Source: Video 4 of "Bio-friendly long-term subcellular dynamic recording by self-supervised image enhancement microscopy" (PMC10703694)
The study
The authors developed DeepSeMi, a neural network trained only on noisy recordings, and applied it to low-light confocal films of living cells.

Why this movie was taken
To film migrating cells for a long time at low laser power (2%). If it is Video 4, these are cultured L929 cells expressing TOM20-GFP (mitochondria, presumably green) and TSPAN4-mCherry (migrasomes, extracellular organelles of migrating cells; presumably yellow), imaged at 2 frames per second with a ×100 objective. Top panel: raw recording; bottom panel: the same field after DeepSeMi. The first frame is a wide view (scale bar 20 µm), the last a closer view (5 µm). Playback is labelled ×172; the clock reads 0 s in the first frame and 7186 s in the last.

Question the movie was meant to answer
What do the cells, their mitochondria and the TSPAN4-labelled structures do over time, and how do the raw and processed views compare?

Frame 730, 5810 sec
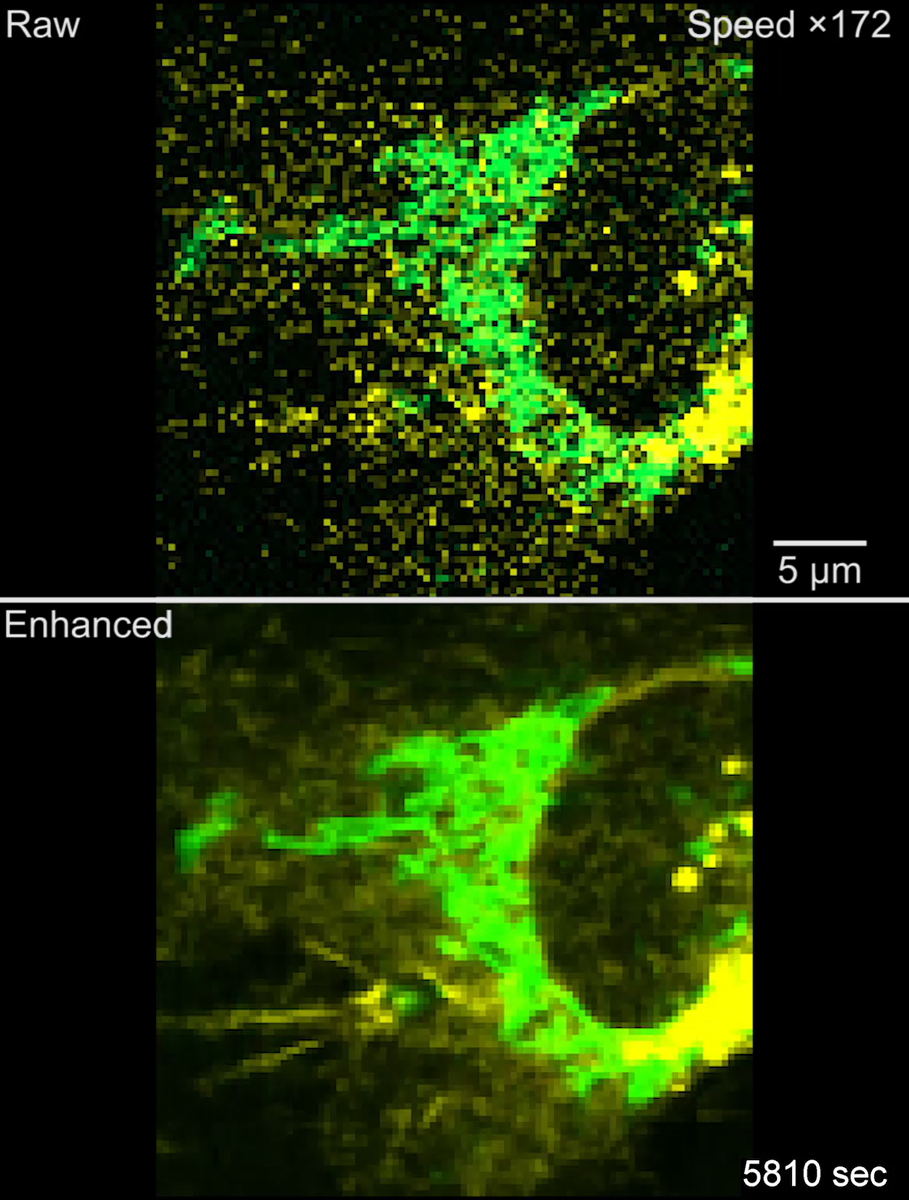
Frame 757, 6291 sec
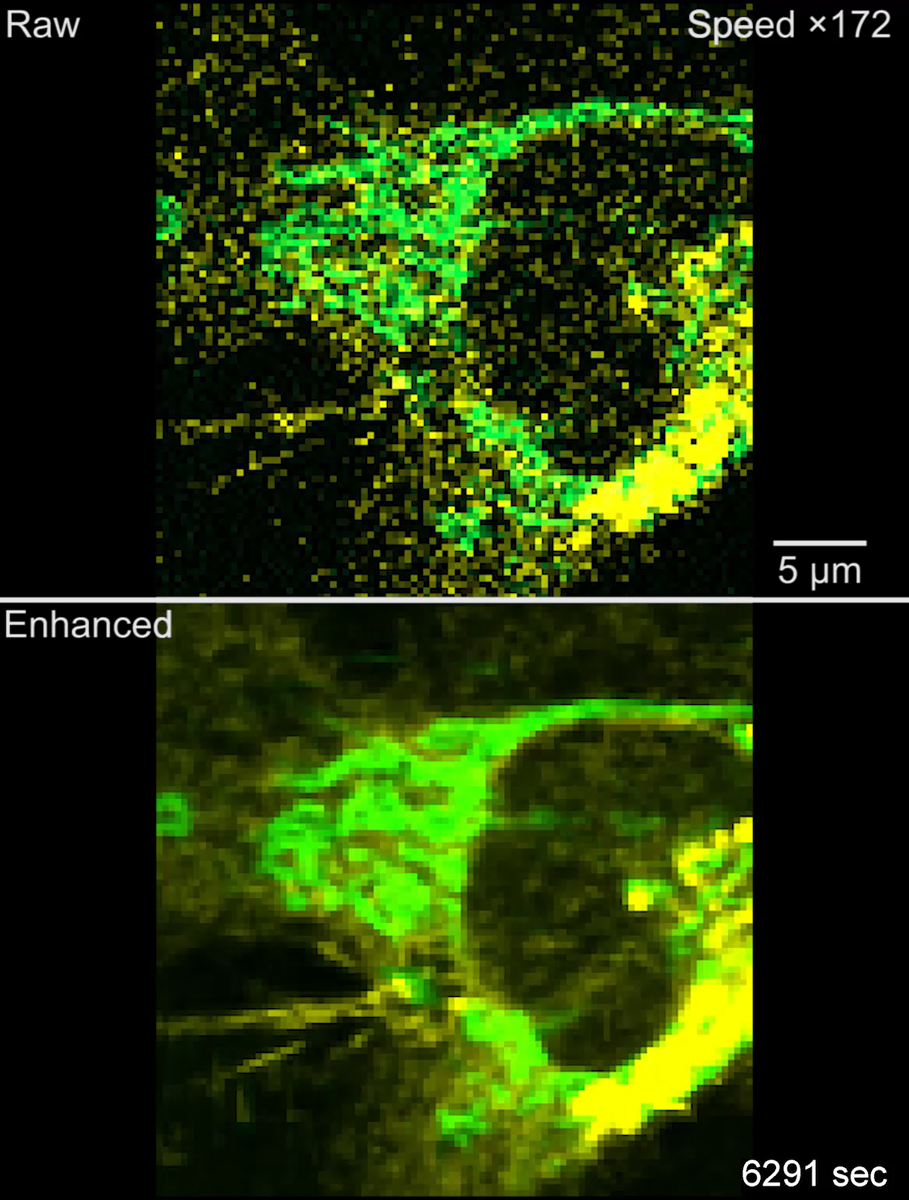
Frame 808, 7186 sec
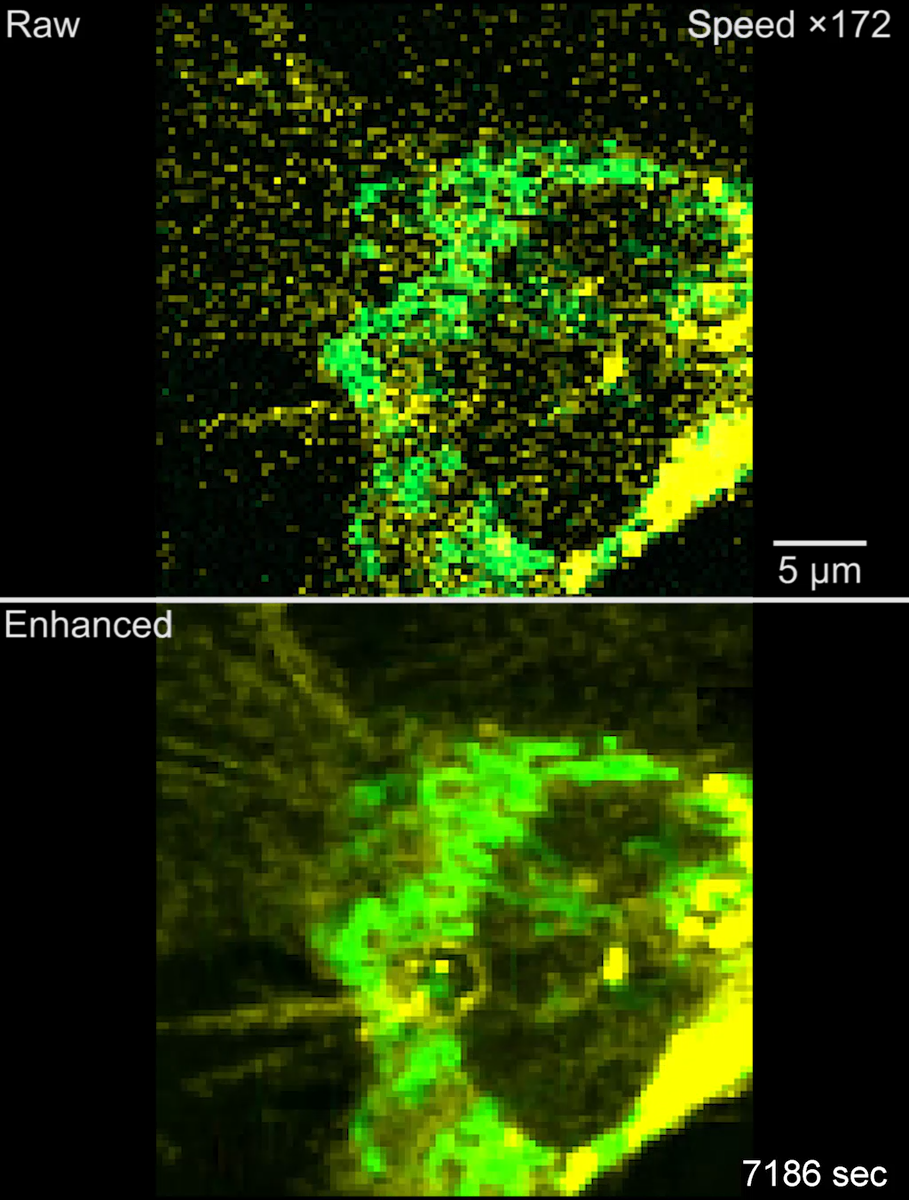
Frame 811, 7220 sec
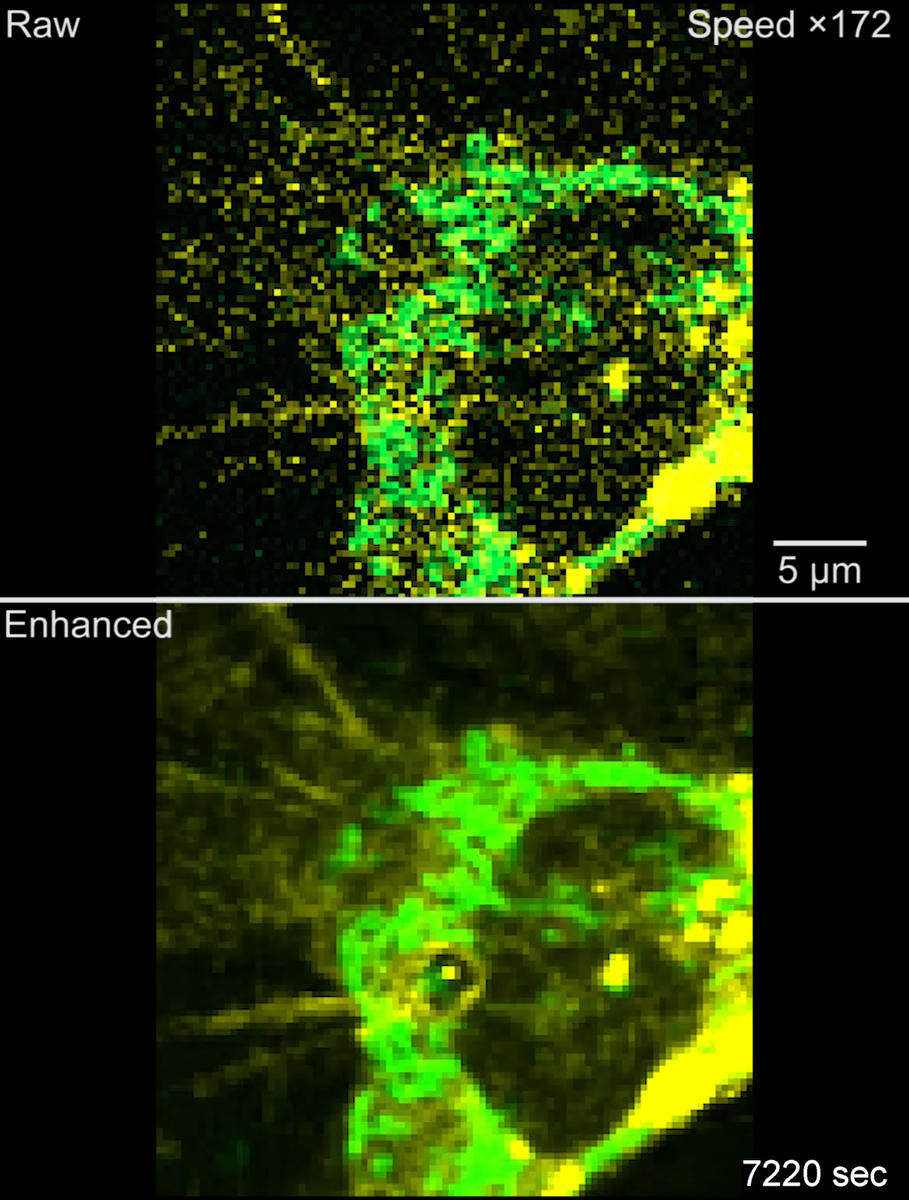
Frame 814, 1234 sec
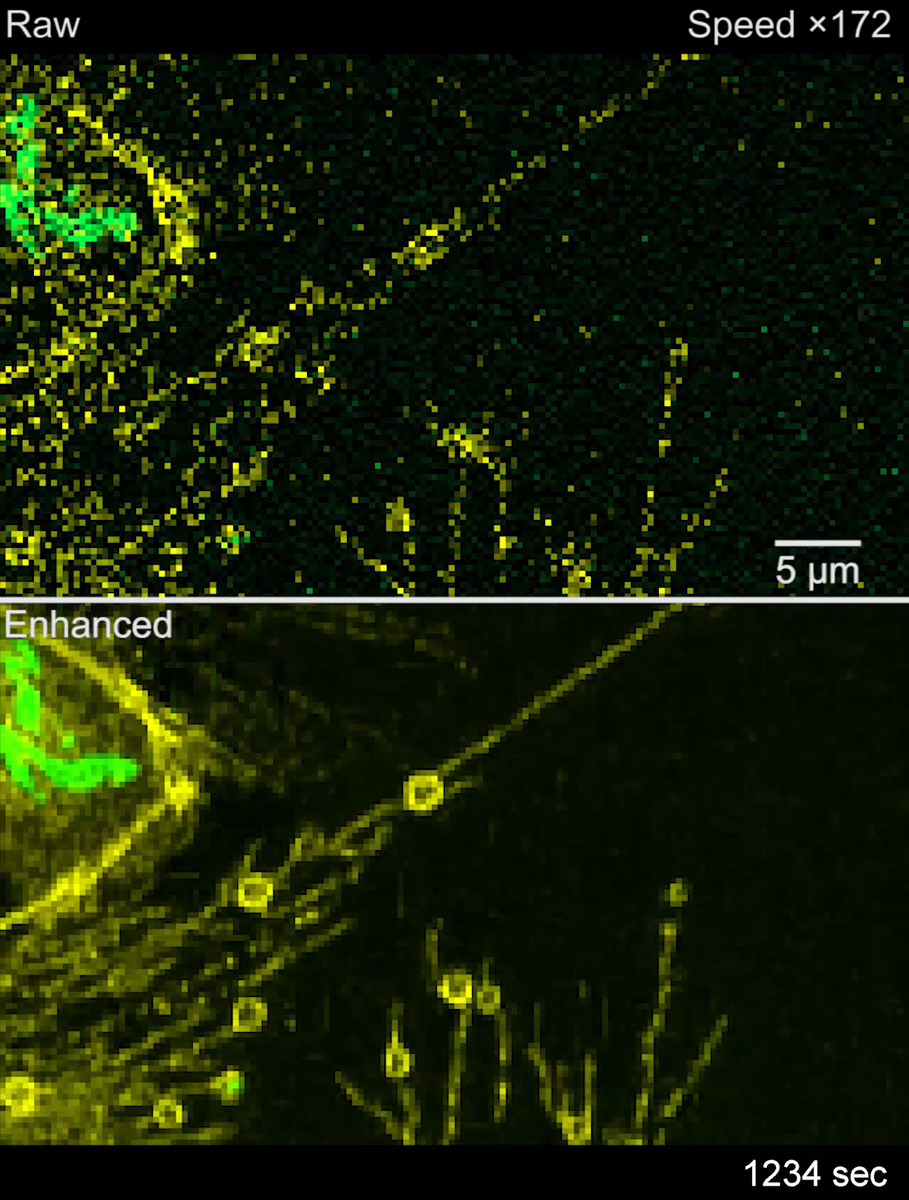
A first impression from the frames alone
TSPAN4-lined ring 3–4 µm wide closes around the end of a foreign-looking process beside an indented nucleus. Frames: a loop forms around the process's TOM20 segment, is a clear ring from about 6670 s and persists to 7220 s. A TSPAN4 spot lies inside, fibres still run up to the ring, the nucleus is indented, and mitochondria part and later crowd the outer side. Inference: the second cell may be nibbling or partly engulfing a mitochondria-containing cell end, or holding it in an open pocket deep enough to press on the nucleus. Neither crossing over nor crossing under the process explains a stable ring with mitochondria rearranging around it.

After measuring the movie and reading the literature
Cell nucleus dents against a ringed mitochondrial remnant
In one filmed event, a crawling mouse cell moves over a strand of membrane holding mitochondrial material, and its nucleus stops and dents by 1–2 micrometres where it meets a 3–4 micrometre ring around that material; whether the cell is engulfing the remnant or the remnant has swollen cannot be told from this film.

What cannot be settled comes first. This is one event in one cell, in a single optical plane, with both cells carrying the same labels. Ownership and closure of the ring, and uptake, are untested.

Two migrating L929 cells crawl among TSPAN4-labelled fibres and vesicles; mitochondria carry TOM20-GFP. The first reader saw a ring closing around a foreign process beside the second cell's nucleus.

The ring is there, in raw averages too. It measures 3.3 to 3.9 µm and stands out from four control windows; four ordinary migrasomes measure 1.5–1.7 µm. A dark-centred loop exists by about 5700–5800 s, earlier than reported, and is a clean ring by about 6600 s. It holds off-centre TOM20 and a TSPAN4 spot, with fibres still attached.

The nucleus advances 7.5 µm towards the ring, then stops at ring height. There is no dent at 6240–6515 s; one of 1.0–1.7 µm is present at 4 of 4 time points from 6790 s, bar one of the 32 settings tried. A cruder script gave inconsistent values.

The content was there first. A TSPAN4-sheathed strand carries several TOM20 swellings from the first frame, and TOM20 at the ring site stays above background in 112 of 112 frames tracked. Neighbouring swellings are close in 55 of 81 backward frames, so one swelling cannot be followed with certainty. The material belongs neither to the second cell's own network nor to the first cell's thin process; its parent is unknown.

Is the cell engulfing it? The ring forms after coverage and slowly, with a nested TSPAN4 structure, which favours a pocket. But the dark lumen is about ten times brighter in raw TSPAN4 than cell-free ground, fibres stay attached, and no TOM20 is seen entering. A swollen remnant is the main rival: Fig. 4d shows a mitochondria-bearing migrasome ending as a similar ring with no cell. That support is one object in one last frame, not clear in raw. I put the two at 0.42 and 0.38. Two small migrasomes overrun by the same cell were only displaced.

The paper's text mentions a migrating cell interacting with a migrasome in Supplementary Fig. 41b, probably this close-up, which I could not open. Uptake of migrasomes by L929 cells, of mitochondria-bearing migrasomes and of fibroblast tracks is known. What is left is one case of a tethered mitochondrial remnant at a dented nucleus.

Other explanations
1. Open pocket or frustrated phagocytic cup of the second cell: ~0.42. Timing and nested TSPAN4 for; lumen not at cell-free level, no closure, no transfer against.
2. Swollen mitochondria-bearing remnant with the cell over or around it: ~0.38. One look-alike without a cell for; slow growth after coverage against.
3. Projection of a cell edge or ruffle around the strand, no chamber: ~0.13. Against: near-circular ring for ~600 s and a dent that appears only once the nucleus meets it.
4. A vacuole or macropinosome of the second cell containing its own mitochondria: ~0.05. Against: TOM20 present at the site before and during coverage; but rival peaks in 55 of 81 frames mean late exchange is not excluded.
5. Denoiser artefact or splice: ~0.02. Ring in raw averages, no jump inside the clip.
For the dent alone: the nucleus could be shaped by the cell's own turning. The dent's place and onset at the ring argue against this, but n = 1.

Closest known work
Nearest opened: PMC11473597 (review): migrasomes are internalised by neighbouring cells, documented in L929, the same cell line; mechanism unclear. Left as new here: a larger, still-tethered, mitochondria-bearing remnant and a dented nucleus, in 1 event.
PMC10703694 (opened, source): names a migrating cell interacting with a migrasome and shows mitocytosis; Supplementary Fig. 41b unread.
PMC12226421 (opened): isolated HUVEC migrasomes carrying mitochondria taken up by HUVECs in 2 h. Differs: purified vesicles, no live ring, no nuclear dent in the passages read.
PMC10431708 (opened): cancer cells pinch and engulf fibroblast membrane tracks through clathrin structures with frustrated endocytosis. Differs: far smaller scale, no mitochondria.
PMC9023195 (opened, review 2022): says it was unknown whether mitosomes can be engulfed by surrounding cells.
PMC6781437 (abstract in search only): Eph/ephrin trogocytosis, a general precedent.

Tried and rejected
Nuclear area (unstable). First dent script (inconsistent), replaced by a check. First TOM20 tracker started on the cell's own mitochondria and drifted to background, 171 of 186 frames dim; restarted on the spot in a check. Circle fit before frame 765 wanders. Scripts that ended in errors; missing controls redone in a check. Rejected: ring starts when the nucleus arrives; TOM20 object is the first cell's thin process; one single swelling is traceable throughout (other peaks nearby in 55 of 81 frames). Literature search for an engulfed object denting a fibroblast nucleus gave no direct match.

